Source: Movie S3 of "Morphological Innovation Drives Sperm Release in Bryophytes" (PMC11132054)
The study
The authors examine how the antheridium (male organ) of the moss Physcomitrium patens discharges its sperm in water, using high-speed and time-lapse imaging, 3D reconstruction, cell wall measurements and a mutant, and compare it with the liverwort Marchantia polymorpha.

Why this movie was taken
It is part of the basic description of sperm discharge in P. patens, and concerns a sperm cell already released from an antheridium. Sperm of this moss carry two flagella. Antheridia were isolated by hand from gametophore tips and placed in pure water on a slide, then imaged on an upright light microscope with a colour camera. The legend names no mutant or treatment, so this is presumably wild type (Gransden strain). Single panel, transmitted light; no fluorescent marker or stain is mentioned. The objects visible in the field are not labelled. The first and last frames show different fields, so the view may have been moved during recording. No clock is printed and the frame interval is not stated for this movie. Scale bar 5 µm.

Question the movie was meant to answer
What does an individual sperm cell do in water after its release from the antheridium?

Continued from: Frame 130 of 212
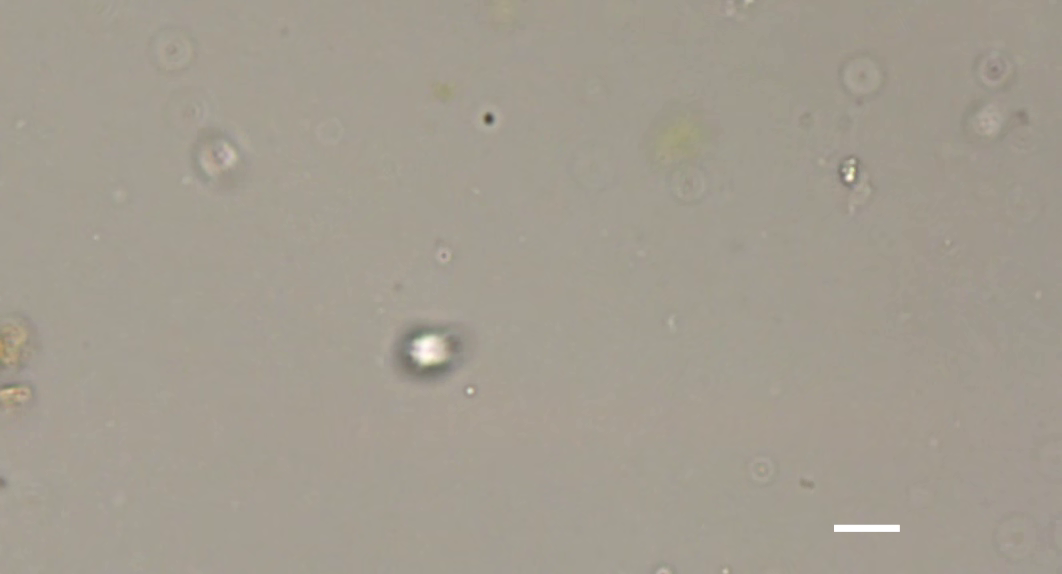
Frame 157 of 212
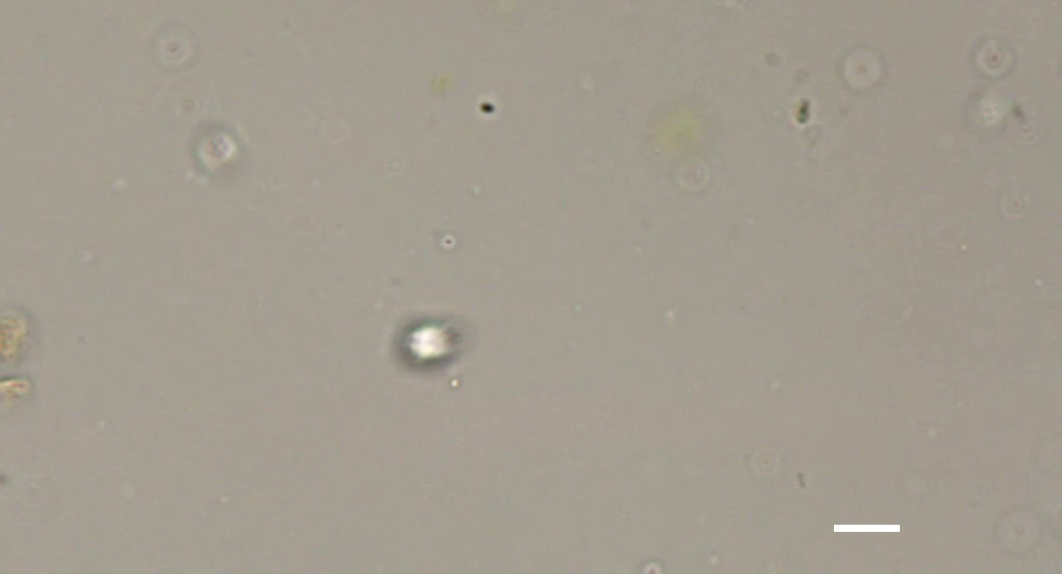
The sperm keeps rolling forward on a diagonal course, and it changes depth as it goes. Between about frames 136 and 139 it switches from bright to dark, while the ringed and refractile bodies keep their contrast. It has therefore passed through the plane of focus, rather than the microscope being refocused; which way it went in depth cannot be told.

It gains about 5.5 µm, shared roughly equally between outward (away from the former tissue side) and sideways motion. The side-to-side swings and turning outline continue at about 13 frames each, so brief backward steps belong to the corkscrew and are not lost heading. Each turn now carries it only about 2 µm in the image. It may be swimming more slowly, or partly toward or away from the viewer.

The flagella go with it. Dark knobs or filaments lie ahead of the cell near frames 144–148, and a thin filament curls from its trailing side near frames 148–153. A separate, stationary granule also lies ahead and should not be taken for a knob. The bar-like, lobed and spotted outlines fit a small coiled body seen from changing angles.

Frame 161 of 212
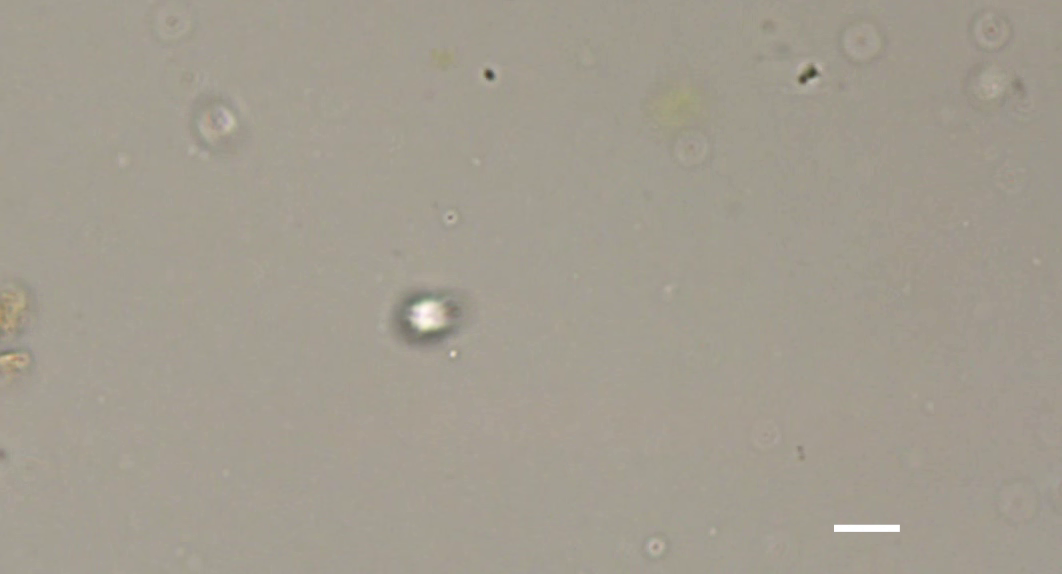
The sperm turns through part of one roll and makes little headway. It covers roughly 3 µm in four frames, with steps up to about 1.2 µm, but ends only about 1 µm from its starting point relative to the refractile and ringed bodies. Four frames are only about a third of one turn of its corkscrew, so this zigzag does not by itself mean that it has stopped advancing.

The cell goes from a dark upright body to a knobbly cluster, then darkens into a slanted, lobed form. The ringed and refractile bodies hold their contrast, so this is probably the coiled body rolling and not a focus change. A thin filament ending in a dark spot hangs from the trailing side near frame 158, so at least one flagellum is still extended. The nearby dark granule also rotates and wanders about half a micrometre, as Brownian motion allows, but its frame-to-frame steps are smaller than the cell's.

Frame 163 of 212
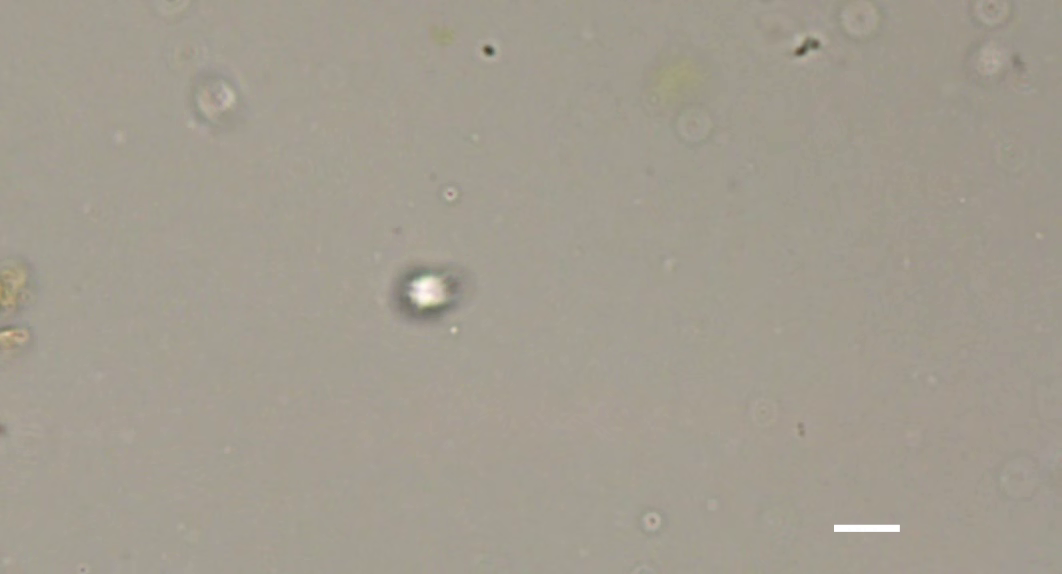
The sperm continues its roll with almost no net advance in two frames. Relative to the refractile and ringed bodies, it takes two steps of about 0.7 µm in nearly opposite directions, leaving a net shift of only about 0.3 µm. The view moves by almost 2 µm but carries every body with it. The nearby dark granule shifts by only about 0.1 µm against the same references, so the steps are probably the cell's own, although so brief a displacement is weak evidence of swimming by itself.

The cell changes from a slanted, lobed form to a flatter, broader one and back to an elongated, slanted one, while its neighbours keep their contrast. This fits the coiled body passing through a small part of one turn. Dark spots lie close ahead of it, one of which may be the flagellar knob, but no filament is resolved in these two frames.

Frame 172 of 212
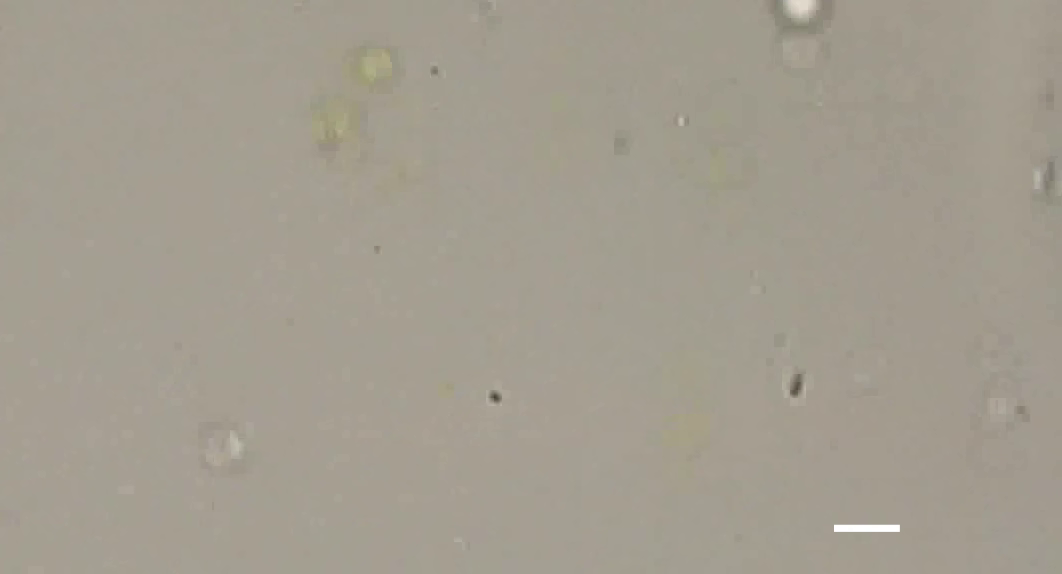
The presumed sperm is still active and moves off the spot where it had been turning, but it wanders rather than swimming straight. Relative to the dark granule and a ringed body, which keep their spacing to about 0.1 µm while the view moves roughly 26 µm, it ends about 1.4 µm from its starting point, slightly nearer the granule. Early steps of about 0.6–1 µm largely cancel. Most of the gain comes late, during the large view movement, so motion blur makes that step's timing and size uncertain, but not the net shift.

The cell's long axis turns from lying across the field to nearly perpendicular. The granule is sharp again at the end, so blur does not explain the final orientation. This fits a compact cell tumbling under thrust from its unresolved flagella, although Brownian rotation could contribute. At roughly 2 µm long, it shows no uncoiling.

More plastid-like bodies, another refractile body and an elongated dark body enter view; none can yet be called motile.

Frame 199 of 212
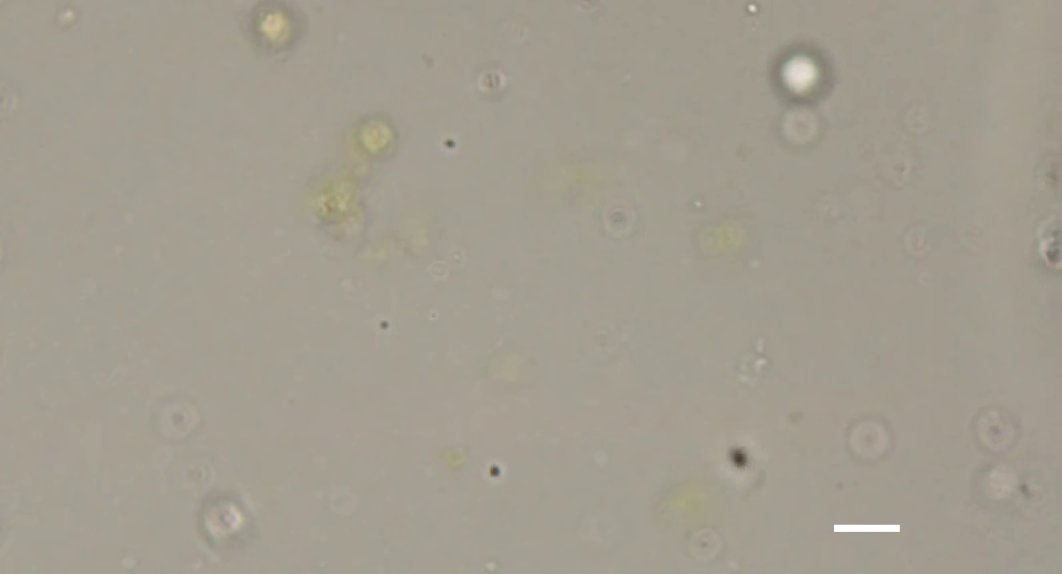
The sperm keeps corkscrewing, and its course again points away from the side where the antheridial tissue lay, now toward the dark granule. Relative to that granule and the ringed bodies it gains about 4.5 µm, almost all in this direction. The gains look uneven: about 2 µm by frame 185, less than 1 µm over the next ten frames, and about 2 µm more by frame 199. However, the cell is never at rest, moving about 0.5 to 1 µm per frame throughout, and forward and sideways motion both rise and fall together about every 13 frames. The apparent pause is therefore mainly the backward part of a turn. Each full turn carries it about 2 µm.

Its long axis turns in the same rhythm while the granule stays sharp, so the whole body is rotating regularly and not tumbling at random. Dark, rounded spots accompany it on the leading side near frames 180–184 and 192–194, and probably mark the flagellar tip; the filament itself is hard to follow because the cell is now well out of focus. After the early view movement its neighbours hold almost still.

More ringed bodies become visible as the image sharpens, but they hold their spacing and could be inactive sperm or vesicles. The dark body at the field's edge now shows a rim and inner structure, and stays put.

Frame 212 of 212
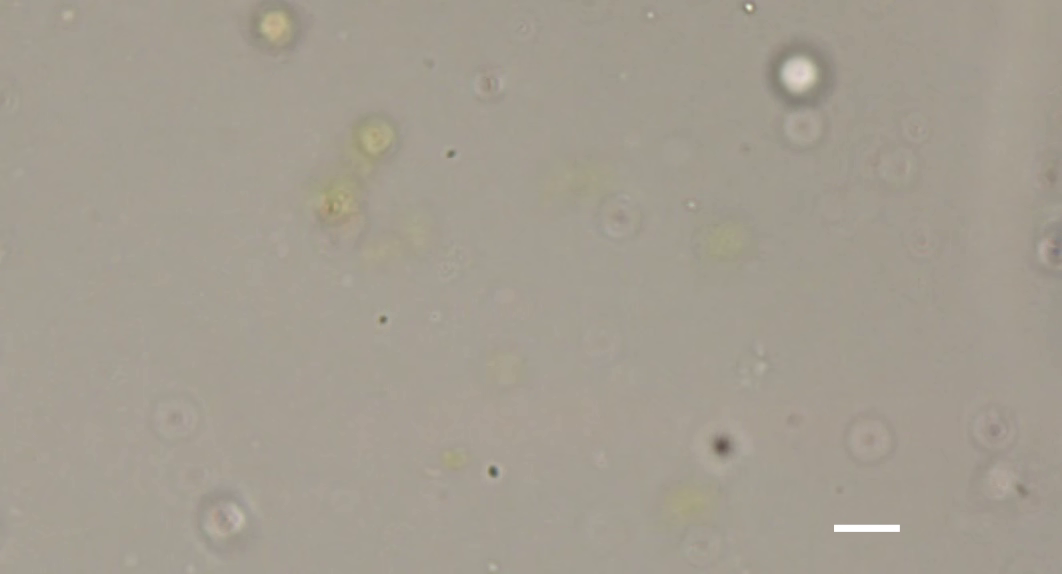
The sperm is still swimming at the end, rolling as regularly as before while gaining about 1.6 µm toward the dark granule and slightly to one side. Thirteen frames are about one turn of its corkscrew, so the sideways step, the brief backing away and the later forward swing make up a single cycle, and the net gain is close to that of the turns just before.

Over these frames its long axis turns through about half a circle, predominantly one way, and the cell blurs while its neighbours stay sharp, before looking compact again. This fits a coiled body driven round by off-centre flagellar thrust, with some change of depth. Small granules elsewhere drift by up to 0.8 µm, so this displacement alone is weak evidence of propulsion; the rhythm and the earlier travel are stronger.

The cell is too far out of focus here to show its flagella. No other body clearly swam.

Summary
A moss sperm leaves the antheridium when water bursts its tip cell, then depends on its two flagella to reach an egg through a water film. Discharge was already over at frame 1. One compact cell, about 2 µm across, then swam until frame 212, the only body to do so. A thin flagellum at least 5 µm long, ending in a small knob, reached out ahead of it, clearest at frames 63–71, 84–100 and 105–126. A second filament curled from its trailing side at frames 99, 127–130 and 148–158. The leading flagellum's knob, the cell's outline and its sideways swing all cycled about every 11 to 13 frames, so body and flagella rotated together and the cell advanced along a corkscrew. It gained about 3 µm per turn until roughly frame 130 and about 2 µm afterwards. At frames 136–139 it crossed the plane of focus. Its course led away from the antheridial tissue, with a strong sideways component until about frame 160, for a net displacement of roughly 40 µm. Surrounding round bodies and debris only jittered or moved with the view. Without a clock, speed and beat rate are unknown.

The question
A released sperm swims freely in plain water, by beating long flagella that extend from a small, coiled body. It rolls as it goes, and its wobble averages into persistent net travel. Frames 103–130 are the strongest evidence: the view is still, neighbours stay fixed, the flagellum is visible and the cell gains about 6.5 µm. Short stretches with little advance, such as frames 31–34, 157–163 and 185–195, are largely parts of the regular wobble, and do not show that beating stopped. Motility lasts throughout, and no attractant was deliberately supplied. The frames sample the flagellum too coarsely to show its waveform, so how it produces thrust is inferred. One tracked cell cannot show what sperm typically do, and the moment of release is not shown.

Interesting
1. The leading flagellum and the body rotate at one pace, so the cell follows a corkscrew. I am confident of the shared rhythm, which fixed neighbours lack, but less sure of its handedness or whether the true beat is much faster. High-speed imaging in three dimensions would settle both.

2. The flagellum carries a knob at its tip, and a rounded patch stays against the body. The knob could be a curled or swollen tip; the patch could be part of the second flagellum, leftover cytoplasm or vesicle wall. I am confident that both are attached, but not of what they are. Membrane, tubulin and DNA dyes would distinguish these.

3. Progress per turn falls after about frame 130, around when the cell leaves the plane of focus. It may be slowing, or swimming partly along the line of sight. Confidence is low; a focus series and a known frame rate would tell.

4. Many ringed bodies never swim. They could be sperm still in the vesicle wall in which this moss releases them (PMC8128824), empty vesicles, or debris from broken cells. I am confident that they do not visibly swim, but unsure what they are. DNA staining and longer recording would show whether they are sperm and later activate.

